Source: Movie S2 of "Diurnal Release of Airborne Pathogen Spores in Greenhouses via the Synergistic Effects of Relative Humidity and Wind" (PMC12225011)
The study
C. cassiicola causes target leaf spot of cucumber in greenhouses. Its spores are elongated (about 122 µm long, 7 µm wide), divided by septa, and mostly joined end to end in chains of 2–4 at the tip of a conidiophore. The authors study how relative humidity and wind affect spore release and spread.

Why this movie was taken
It is one of several live recordings of C. cassiicola while the air dries. According to the methods, the fungus was grown for about 48 h at 25 °C on the side of a PDA block in a small sealed acrylic box (20 × 20 × 10 mm), where humidity reached about 100%. The box was then opened and calcium chloride, a desiccant, was added to lower the humidity; chains were watched under a light microscope. There is no fluorescent marker; the view is a single panel. No clock, humidity reading or scale bar is visible in the supplied frames, and frame interval and playback speed are not stated. About half of the file's frames are duplicates.

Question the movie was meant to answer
What happens to the shape, position, interior and attachment of the spores, if anything, as humidity falls?

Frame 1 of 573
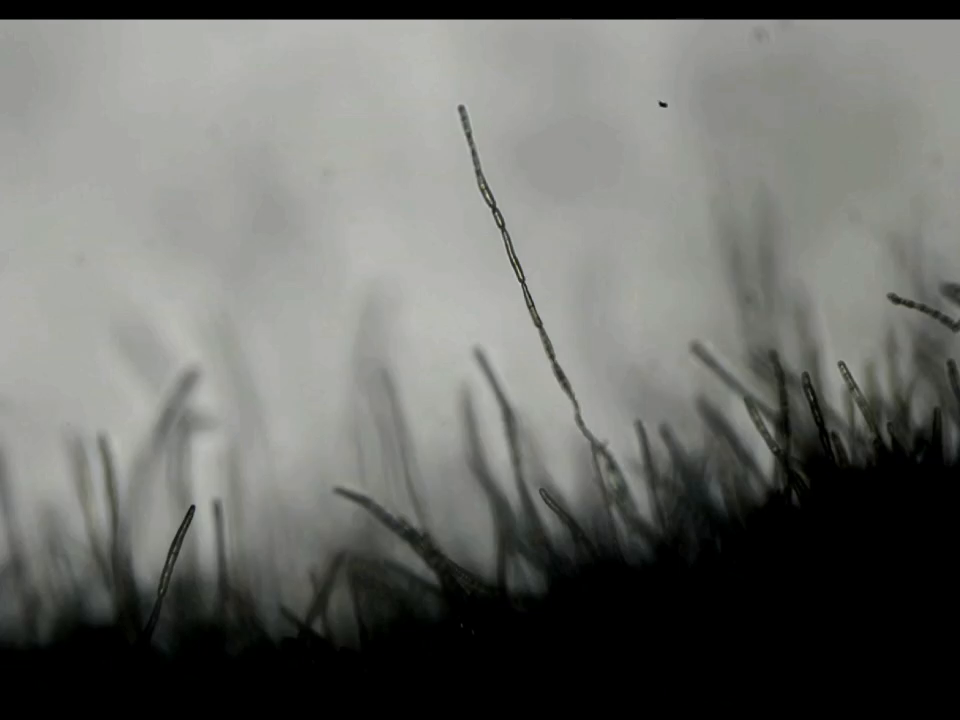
The colony of *C. cassiicola* is holding its spores up in the air, where they could be carried off. Conidiophores rise from the dense mycelium on the agar block, and one long chain of conidia projects well past its neighbours, still joined end to end and linked to the colony at its base. In *Corynespora*, a conidiophore extrudes each conidium through a pore in its tip, and further conidia bud from the last, leaving narrow junctions between them. Internal walls divide each conidium into compartments, and in saturated air water fills the cells and turgor presses on the wall.

Drying should draw water out through the wall. The experiment asks whether this loss collapses, bends or twists the spores, changes their contents, or strains the junctions enough to break them.

For now the chain is intact, nearly straight and upright. Several upper and middle compartments have smooth outlines and bright centres, consistent with hydrated cells, the contrast coming from refraction by wall and cytoplasm. Toward the base the chain is thinner, duller and uneven. That stretch may be already losing water, or simply be narrower or older; one frame cannot decide, nor show whether drying has begun. No detachment is visible yet.

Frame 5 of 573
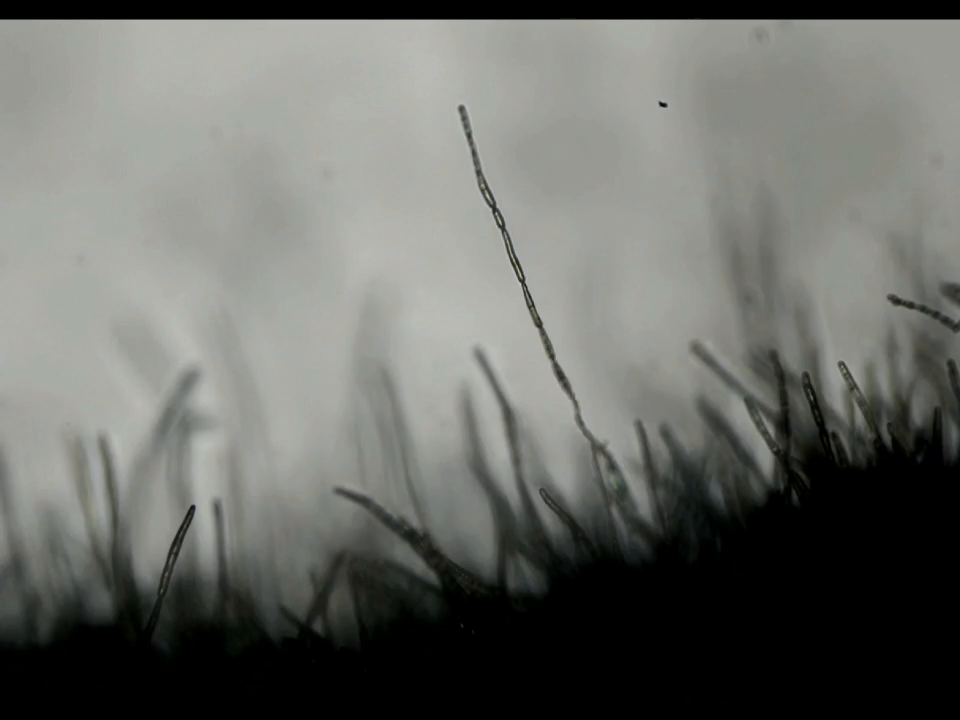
The chain has not visibly responded over this short stretch. It keeps the same lean, the same slight bends and the same bright compartments, and it remains joined to the colony. The neighbouring conidiophores also hold their positions, so no conidium has twisted, collapsed or come loose.

The thin, uneven stretch near the base is unchanged too. It is therefore not shrinking fast enough to show here, though this does not tell us whether it had dried earlier or was narrow from the start.

Either the air around the chain is still moist, or water is leaving too slowly to deform the walls in so few frames. With no humidity reading or frame interval, the movie cannot separate these, and this stretch serves mainly as a baseline for judging later movement.

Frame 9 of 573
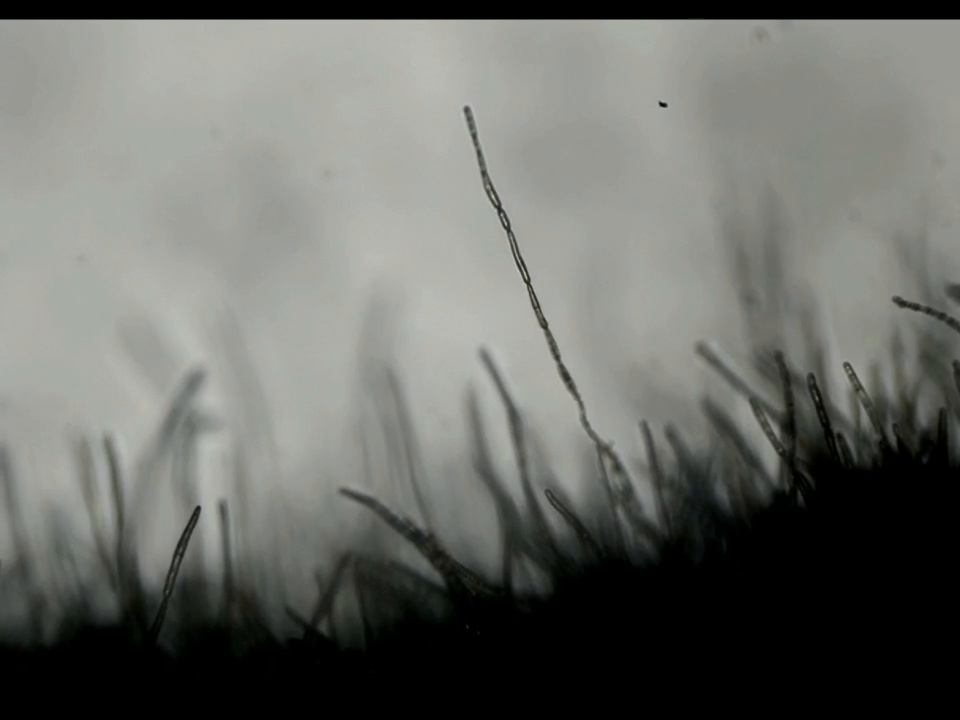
The conidia still show no response of their own to drying: the chain and the surrounding conidiophores have all moved sideways together, by nearly the same small amount, at base and tip alike. A chain driven by its own water loss should swing, bend or twist relative to its neighbours, and this one keeps its lean, its slight bends and its link to the colony. The shared movement probably comes from the agar block shifting or shrinking as it loses water, or from drift of the stage; these frames cannot tell those apart.

Within the chain, the bright compartments keep their outlines and the narrow basal stretch is no thinner, so there is no visible sign of wall collapse or of a junction giving way. The cells probably still hold enough water to keep their shape, or their walls are stiff enough to resist an early loss. Later movement of a conidium has to be judged against its neighbours.

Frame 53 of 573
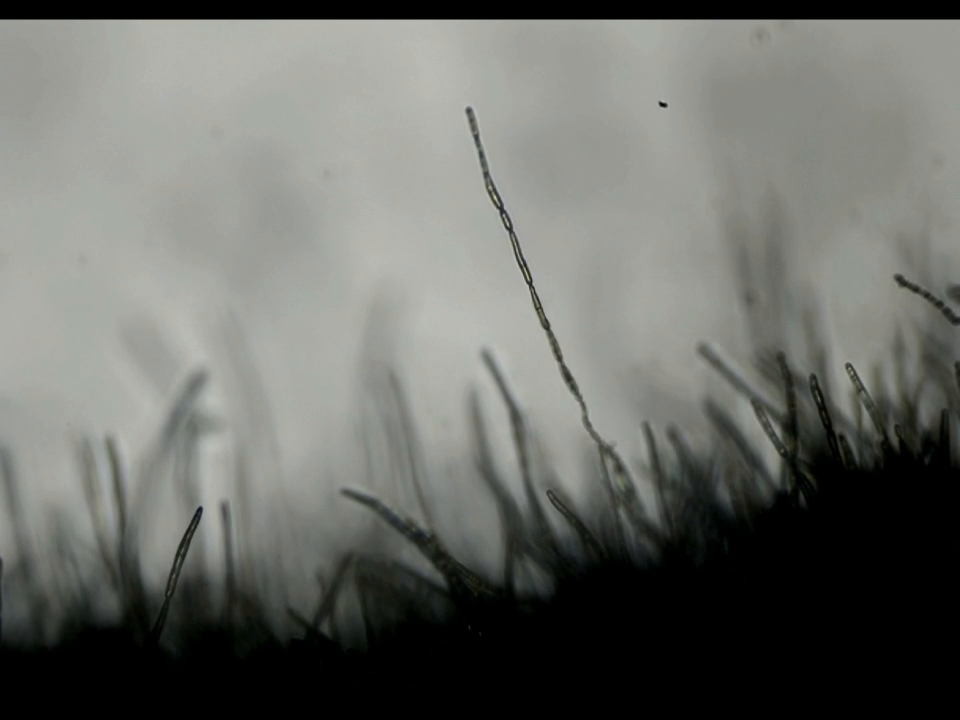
The first conidia to move independently are not in the tall chain but in the beaded, dark chain on the colony's far flank. Its free end dips very slightly, then swings upward with increasing speed, most of the rise coming at the end of the interval. The visible part tilts more steeply while nearby conidiophores hold their angles, so shifting of the agar block cannot explain it.

Probably water is leaving walls unevenly: where one side of the chain or its stalk shrinks more, the stalk bends or twists, and a long chain magnifies that small strain at its tip. Its base is out of view, but by the end a sharp bend shows where the chain leaves view, so the turning may centre there or farther down the stalk. A local air current is possible but would probably stir the neighbours too.

The tall chain shows only the slight shift shared with its surroundings; its compartments and attachment look unchanged. Drying, if it drives this swing, is therefore affecting chains at different times.

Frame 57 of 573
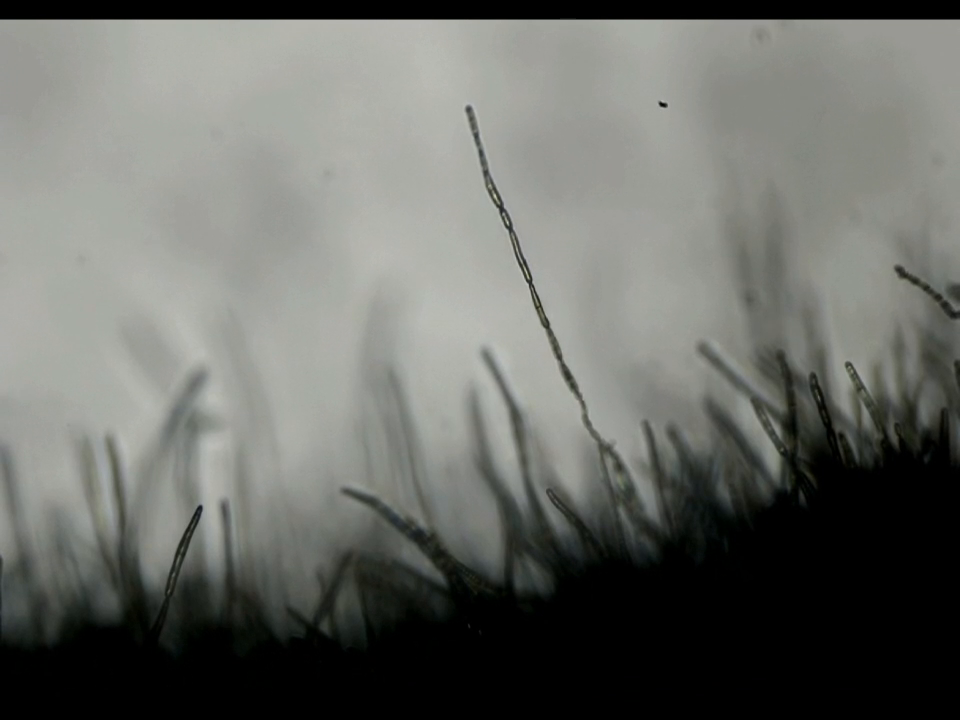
The whole colony is briefly jolted in this interval: the conidiophores and the tall chain jump upward together within two frames and then settle almost back. So abrupt and widely shared a movement points to a knock or stage movement, not to water loss, although the lower flank barely feels it.

The chain on the far flank keeps climbing through the jolt and does not fall back with its neighbours. Measured against them, its free end rises by a little more than one conidium's width, at least as fast as just before. The visible chain steepens slightly, and a sharp bend shows where it leaves view, so part of the turning probably occurs at that bend, perhaps with more in the hidden stalk. Continued one-way movement fits progressive, uneven water loss from a wall better than a passing puff of air, though it does not prove it.

The tall chain remains joined and returns to its lean after the jolt, with the same bends, bright compartments and narrow base. If drying is driving the flank chain, this one has not yet visibly responded.

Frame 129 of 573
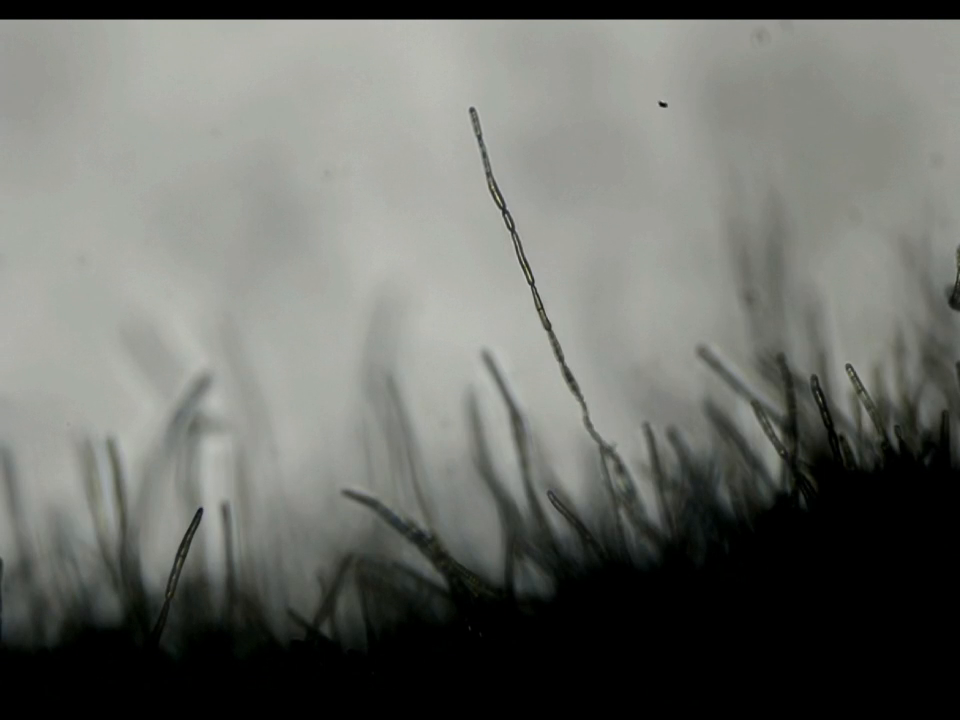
The flank chain is being turned through a large angle and is folding upright. It first steepens gradually, then swings much faster late in the interval, passing roughly vertical as its upper part leaves view. The free end sweeps an arc around the bend at the edge of view, which hardly moves, so much of the turning occurs at or near this visible elbow.

Uneven drying could do this if a thin-walled junction or stalk shrinks more on one side. Slow steepening followed by a quick swing suggests strain building and then yielding, though twisting of the unseen stalk could look similar. The chain's compartments look brighter during the swing, probably because its angle or focus changed; refilling is unlikely. No break is visible.

The tall chain stays joined with similar outlines. Its tip sways by less than half a conidium's width while neighbouring conidiophores stay still, and it does so during the flank chain's fastest swing. A shared change in the air could explain that timing, but the sway is too small to call a clear drying response.

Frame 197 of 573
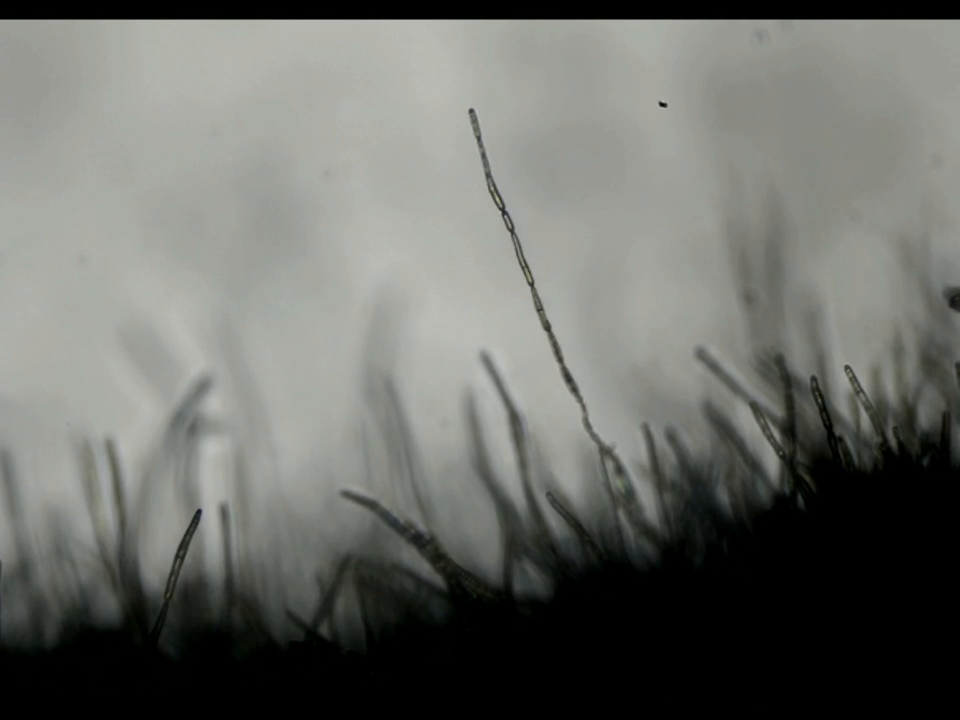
The flank chain completes its fold early in this interval: its upright part swings past vertical and out of view within a few frames, leaving the dark elbow. Movement there does not stop. Almost at once a short, blunt, blurred end springs out beside the elbow, stands there while turning slowly upright, and then slips out of view in the direction the chain went. It could be part of the folded chain swinging back or a neighbouring conidium brought along; its attachment is not resolved. After that the elbow changes little.

A fast fold with an abrupt reappearance suits stored strain released in steps at a yielding wall or junction, although twisting of the hidden stalk could do the same. The conidia beyond the bend are hidden, so they may still hang from it or may have broken off.

The tall chain stays attached. Its tip sways outward by a fraction of a conidium's width and then drifts back, slightly more than its neighbours move. Such a small, reversible sway is not yet a lasting bend, and its bright compartments and narrow base show no clear change.

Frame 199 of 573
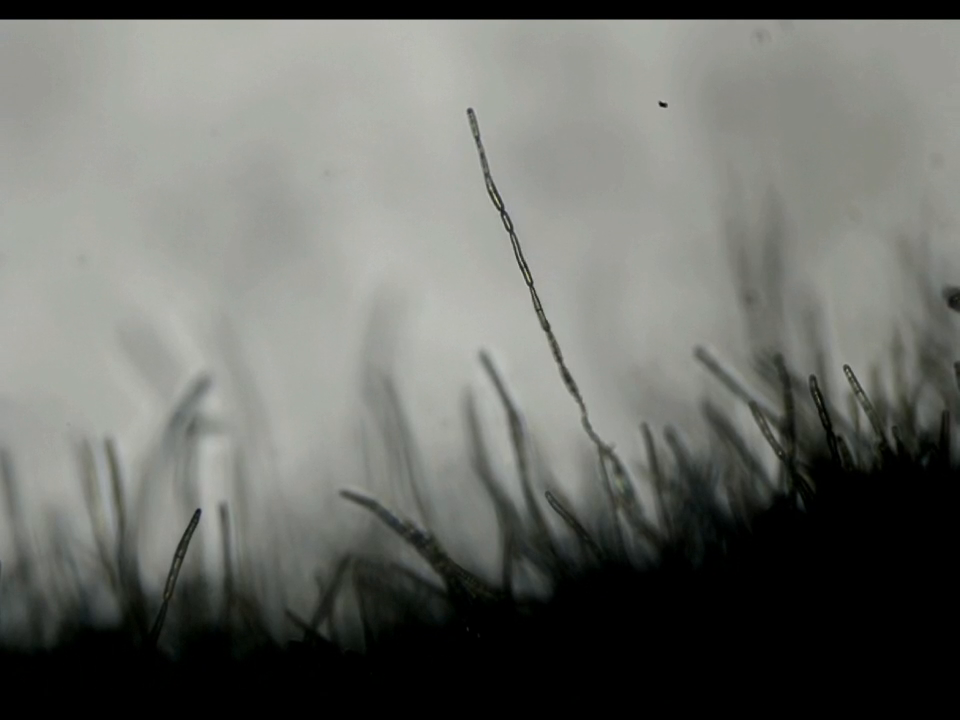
The colony makes no visible new response in this very short interval. The tall chain stays joined along its length and linked to its conidiophore, with the same lean, bends and narrow base. Its tip shifts by only a hair's breadth, much as several neighbouring conidiophores do, so the chain is not swinging on its own. The flank chain's elbow also stays put, which fits a bend that has already yielded and has little stored strain left to move it.

The walls of the tall chain's upper conidia look slightly darker and their bright centres a little narrower. Nearby conidia and the background change tone at the same moment, so this is more likely a small change in focus or image rendering than water loss from the cells. The compartments keep their outlines and no junction opens. If these conidia are drying, they have not yet lost enough water to deform visibly.

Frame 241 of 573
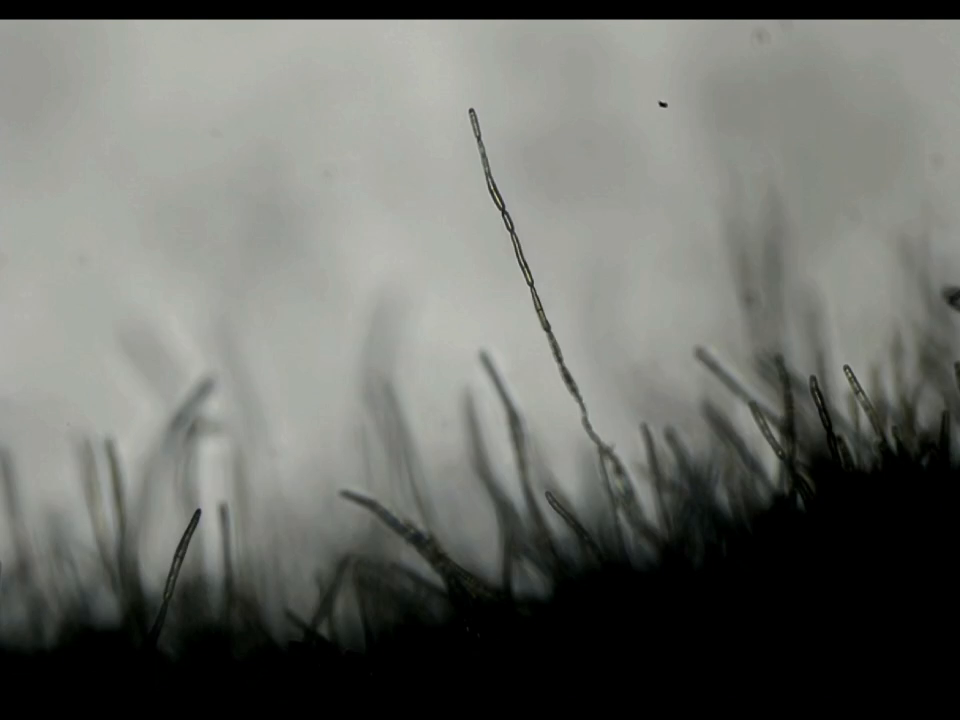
The tall chain begins to rock on its own. Its tip first drifts back a little, then flicks forward, drops back sharply and starts forward again, all by less than one conidium's width, while the neighbouring conidiophores hold nearly still. The lower half of the chain hardly shares the later flicks, so they arise partly by bending along the chain. Brief air movements over a long, slender chain could produce them; so could small strains building and slipping as walls dry unevenly. Reversal favours air movement for part of it, but the frames cannot separate the two.

The uppermost conidia also sharpen toward the end while the lower chain and neighbours do not, so the tip is probably moving in depth as well, toward the plane of focus. The conidia remain joined end to end and linked to the conidiophore, and no wall has visibly caved in. If water is leaving, it has not yet bent the stalk for good.

At the far flank, the elbow keeps its place, while a blurred body beside it edges slightly farther into view.

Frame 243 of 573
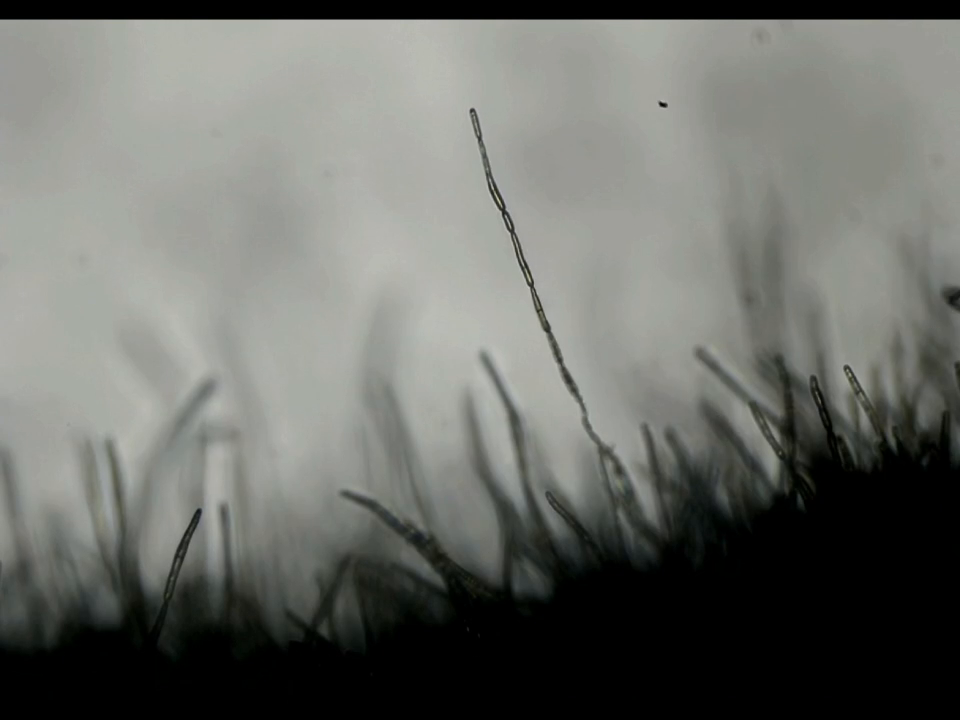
A slender, curved structure, probably a conidium or short chain, snaps aside next to the arching conidiophore on the colony's low flank. Its dark curve leaves its place within one frame, and a fainter, similar curve appears a short way over, at the edge of the bright gap beside it. A blurred crosspiece at its upper end shifts the same way and stays in view. The linked parts have therefore jumped to a new position rather than vanished, and nothing here shows a conidium being set free. They are out of focus, so attachment cannot be resolved.

The upper arching conidiophore shifts slightly too, perhaps because it touched the structure, while the short conidia close by keep their positions. That argues against a movement of the agar block. So sudden and local a jump fits release of stored strain, or of two surfaces stuck together, better than gradual shrinkage. Uneven drying could load either, though the frames do not show the cause.

The tall chain remains joined, with the same bends and compartment outlines. Its tip moves by a hair's breadth, continuing its recent rocking.

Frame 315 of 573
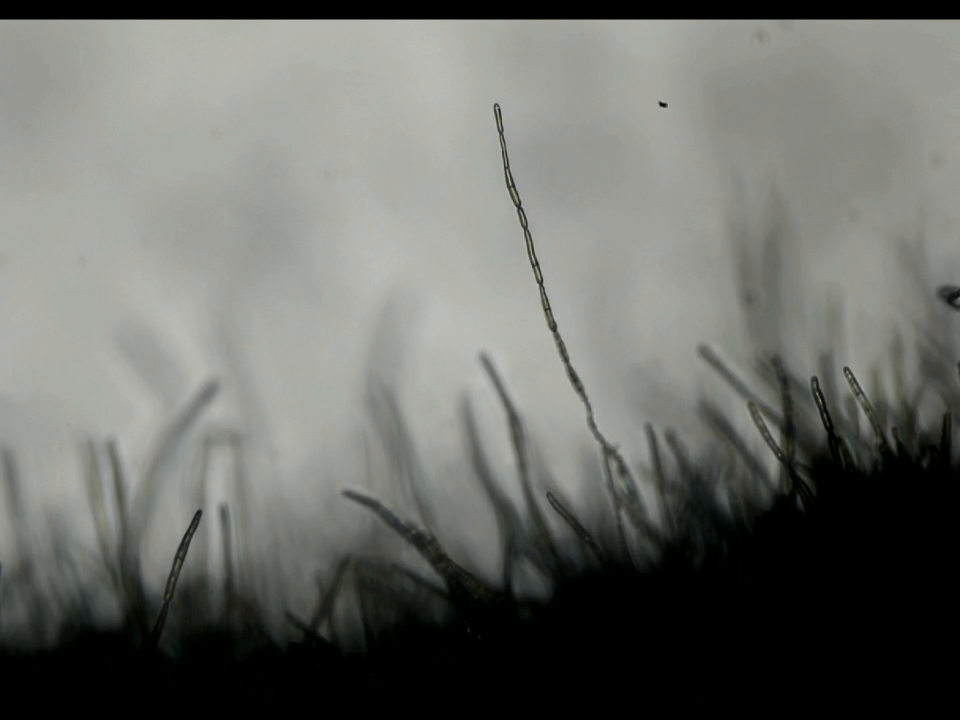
The tall chain now makes its first sustained movement of its own, slowly turning more upright. Its tip moves farthest, fastest at first and then more gently, while neighbouring conidiophores shift only slightly. The plump upper conidia change angle most and the narrow basal stretch largely keeps its slope, so much of the bending lies near where the two meet, with a smaller displacement lower down.

Probably the thin, uneven stretch or a nearby junction is drying unequally around its wall, and the long chain magnifies that small strain. This decelerating drift differs from the flank chain's quick fold: here nothing has visibly yielded.

The uppermost conidia become sharp, showing clear side walls and cross-walls, while the basal stretch and neighbours keep their focus. The tip is therefore probably swinging in depth as well as sideways, perhaps with some twist about its axis. No compartment has clearly collapsed, and the chain stays joined.

At the far flank, a blurred body beside the elbow creeps farther into view, so something there is still being moved.

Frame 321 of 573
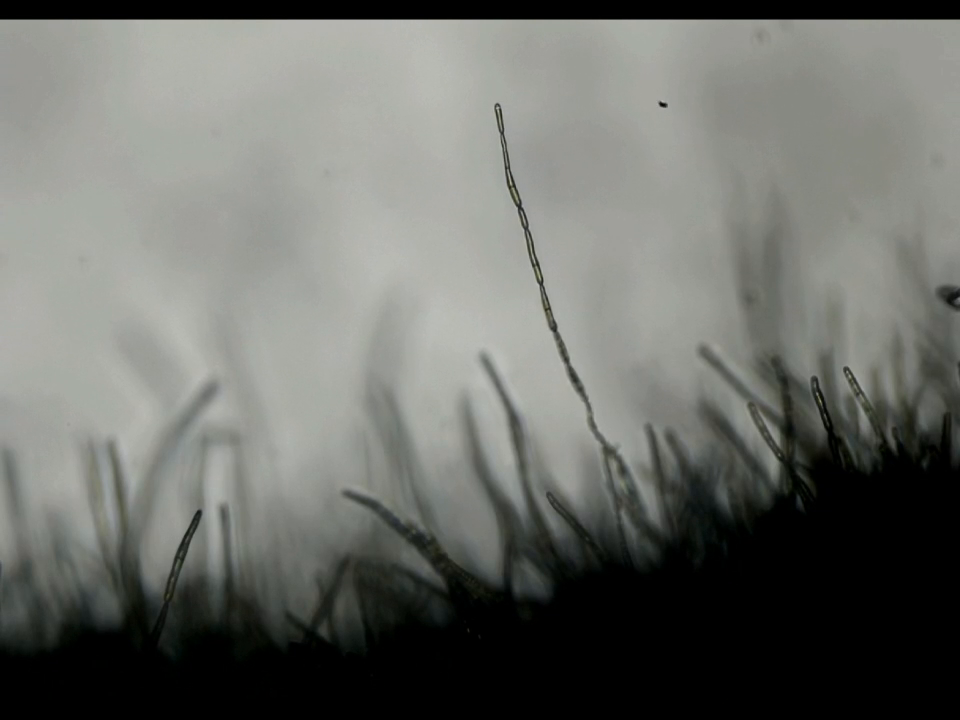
The tall chain barely moves over this very short interval. Its tip shifts by about a hair's breadth in the same upright direction as before, while the narrow basal stretch and the neighbouring conidiophores hold their places. So small a shift fits the slow turning seen earlier, continuing or easing off, but cannot confirm either on its own. There is no sudden swing, so if uneven drying is loading the thin stretch or a nearby junction, nothing there has visibly yielded.

The bright centres and cross-walls of the upper conidia look slightly altered, but their outlines stay smooth. A slight twist or focus change would explain this as well as water loss, so it is not evidence of collapse. The chain remains joined and linked to its conidiophore, the flank chain's elbow stays where it was, and no further conidium is seen leaving the colony.

